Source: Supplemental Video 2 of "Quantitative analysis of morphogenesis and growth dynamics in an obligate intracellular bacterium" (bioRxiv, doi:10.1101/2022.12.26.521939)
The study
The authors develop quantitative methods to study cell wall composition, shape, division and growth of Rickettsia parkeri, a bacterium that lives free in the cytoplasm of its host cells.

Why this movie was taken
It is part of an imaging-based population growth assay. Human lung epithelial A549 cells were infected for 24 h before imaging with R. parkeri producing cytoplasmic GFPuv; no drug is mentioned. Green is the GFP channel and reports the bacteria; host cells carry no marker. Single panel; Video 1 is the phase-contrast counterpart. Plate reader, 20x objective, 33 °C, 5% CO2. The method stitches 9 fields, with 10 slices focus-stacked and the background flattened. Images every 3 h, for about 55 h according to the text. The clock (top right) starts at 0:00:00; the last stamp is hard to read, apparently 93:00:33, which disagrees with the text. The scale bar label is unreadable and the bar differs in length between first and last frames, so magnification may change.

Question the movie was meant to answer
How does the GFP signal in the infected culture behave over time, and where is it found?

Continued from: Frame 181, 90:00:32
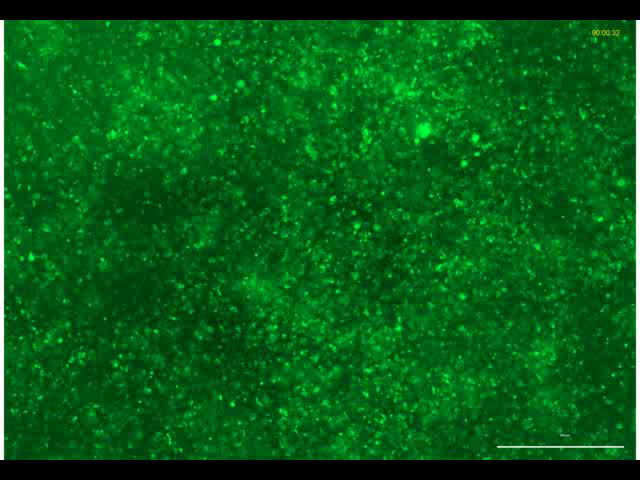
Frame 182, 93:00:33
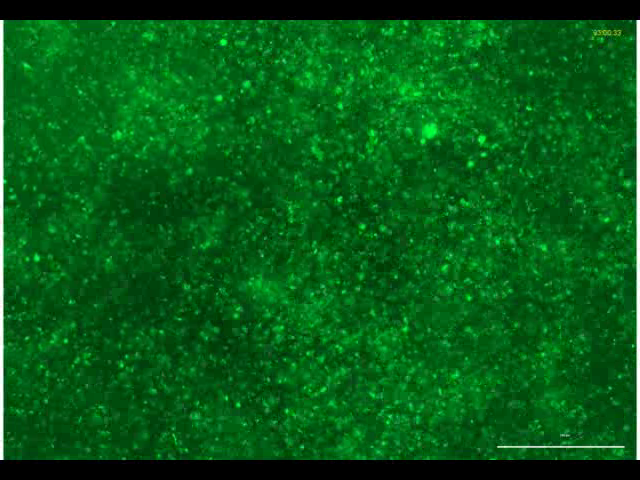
The *R. parkeri* population again shows no growth, loss or spread from 90 to 93 h, with total GFPuv signal nearly level. The lobed body with its small bud, the three bright bodies to its right, the elongated clusters to its left and the paired foci near the centre all shift together with the field, keeping their spacing and size. Over 3 h, about seven in ten of the brightest foci keep their place. Bacteria are therefore neither multiplying nor moving detectably, probably because their A549 hosts are dead or dying: in the companion phase-contrast movie the cells remain shrunken, rounded and fixed.

Small foci look sparser around and below the centre, but compression smears them, so this is not clearance. GFPuv remains rich in the older patches and weaker left of centre: the infection grew from scattered foci into a widespread but uneven population that persists to the end. How many of these bacteria are alive stays open, because stable GFPuv can outlast division.

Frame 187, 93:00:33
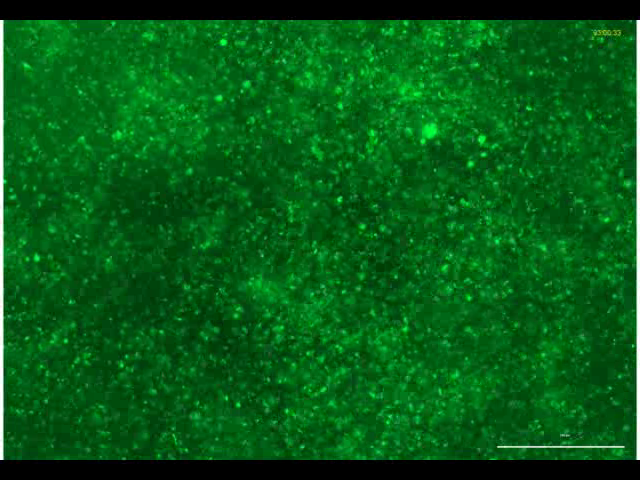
The *R. parkeri* population has not changed, because this is the same 93 h time point: the lobed body, the three bright bodies to its right and the GFPuv-bright clusters all hold their positions. Small foci below and right of centre stay smeared by compression, so the repeat adds nothing on growth.

Over the whole movie, GFPuv signal is too low to follow at first, rises exponentially from about 24 to 48 h with a doubling time near 5 h, gains most between 45 and 54 h, peaks at 54 to 57 h, falls modestly to about 75 h and then stays level. Foci change place at almost every step while the population grows and then stay fixed from about 54 h onward. Signal spreads from scattered foci to most of the culture but stays uneven, weaker left of centre.

Growth and movement end just as A549 cells in the companion phase-contrast movie round up, at about 45 to 54 h. Loss of living hosts therefore probably limits late growth, though no uninfected control shows what killed them and bacterial viability is not reported.

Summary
*R. parkeri* multiplies only inside host cells. In other work it divides in host cytosol and uses actin-based motility to enter neighbouring cells (PMC11796396). GFPuv inside each bacterium makes signal a proxy for bacterial number, if expression stays steady.

At 0 h, already 24 h after infection, foci were sparse, and some were probably loose material or host debris. Little net growth was resolvable through 12 h, although one focus became double by 12 h, a jointed streak by 15 to 18 h and separate spots by 21 h, probably a dividing founder. Foci tripled from 12 to 24 h and quadrupled again by 36 h. Signal rose exponentially to 48 h, doubling about every 5 h, and gained most between 45 and 54 h. Throughout this growth only about one focus in ten kept its place over 3 h.

Net growth then stopped. Signal peaked at 54 to 57 h, fell by roughly a fifth above background to about 75 h and stayed level to 93 h. From about 54 h foci increasingly stayed fixed. In the companion phase-contrast movie A549 cells round up in clusters from 42 h, are nearly all shrunken by 51 to 54 h, and then stop shifting. Host death probably ended both growth and spread, but no uninfected control is available, and stable GFPuv can outlast bacterial life.

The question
GFPuv signal is sparse at first (0–12 h), probably rises by 24 h, increases exponentially to 48 h, peaks at 54–57 h, declines modestly to about 75 h and then holds to 93 h. It starts as scattered foci, builds patches at upper right and below centre, and eventually covers most of the culture, while the area left of centre stays dimmer. The bright upper left is largely uneven stitched background.

The rise, its rate, the plateau and the wide distribution are clear. Viability and location inside individual host cells are not, because host cells are unmarked, and late focus counts suffer from compression, though total signal hardly does. Some of the late decline could be dimming, focus or background drift. The clock advances evenly in 3 h steps to 93 h; the rise ends near the text's 55 h.

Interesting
1. Foci stop changing place at about 54 to 57 h, as host cells in the companion phase-contrast movie round up and stop moving. Loss of host actin dynamics may end bacterial motility, or bacteria may simply be trapped in shrunken cells. I am fairly sure of the timing, less of the cause. Test with a host death dye, an actin marker, minute-scale imaging and uninfected controls.

2. A round body is faintly visible at 24 h, brightens at every step, becomes lobed and about 25 µm across by 48 h, and persists to 93 h. It could be a rounded host cell packed with bacteria, or an autofluorescent dying cell. Confidence is moderate to low. Test with membrane and death dyes and confocal sections.

3. The area left of centre gains foci but stays dimmer to 93 h. A549 cells there may be fewer, since the phase-contrast cultures have bare gaps, or infected later. Illumination could contribute. Test with a host nuclear marker, flat-field correction and bacterial counts per cell, and use a *sca2* mutant, defective in late actin-based motility, to separate spread from local growth.

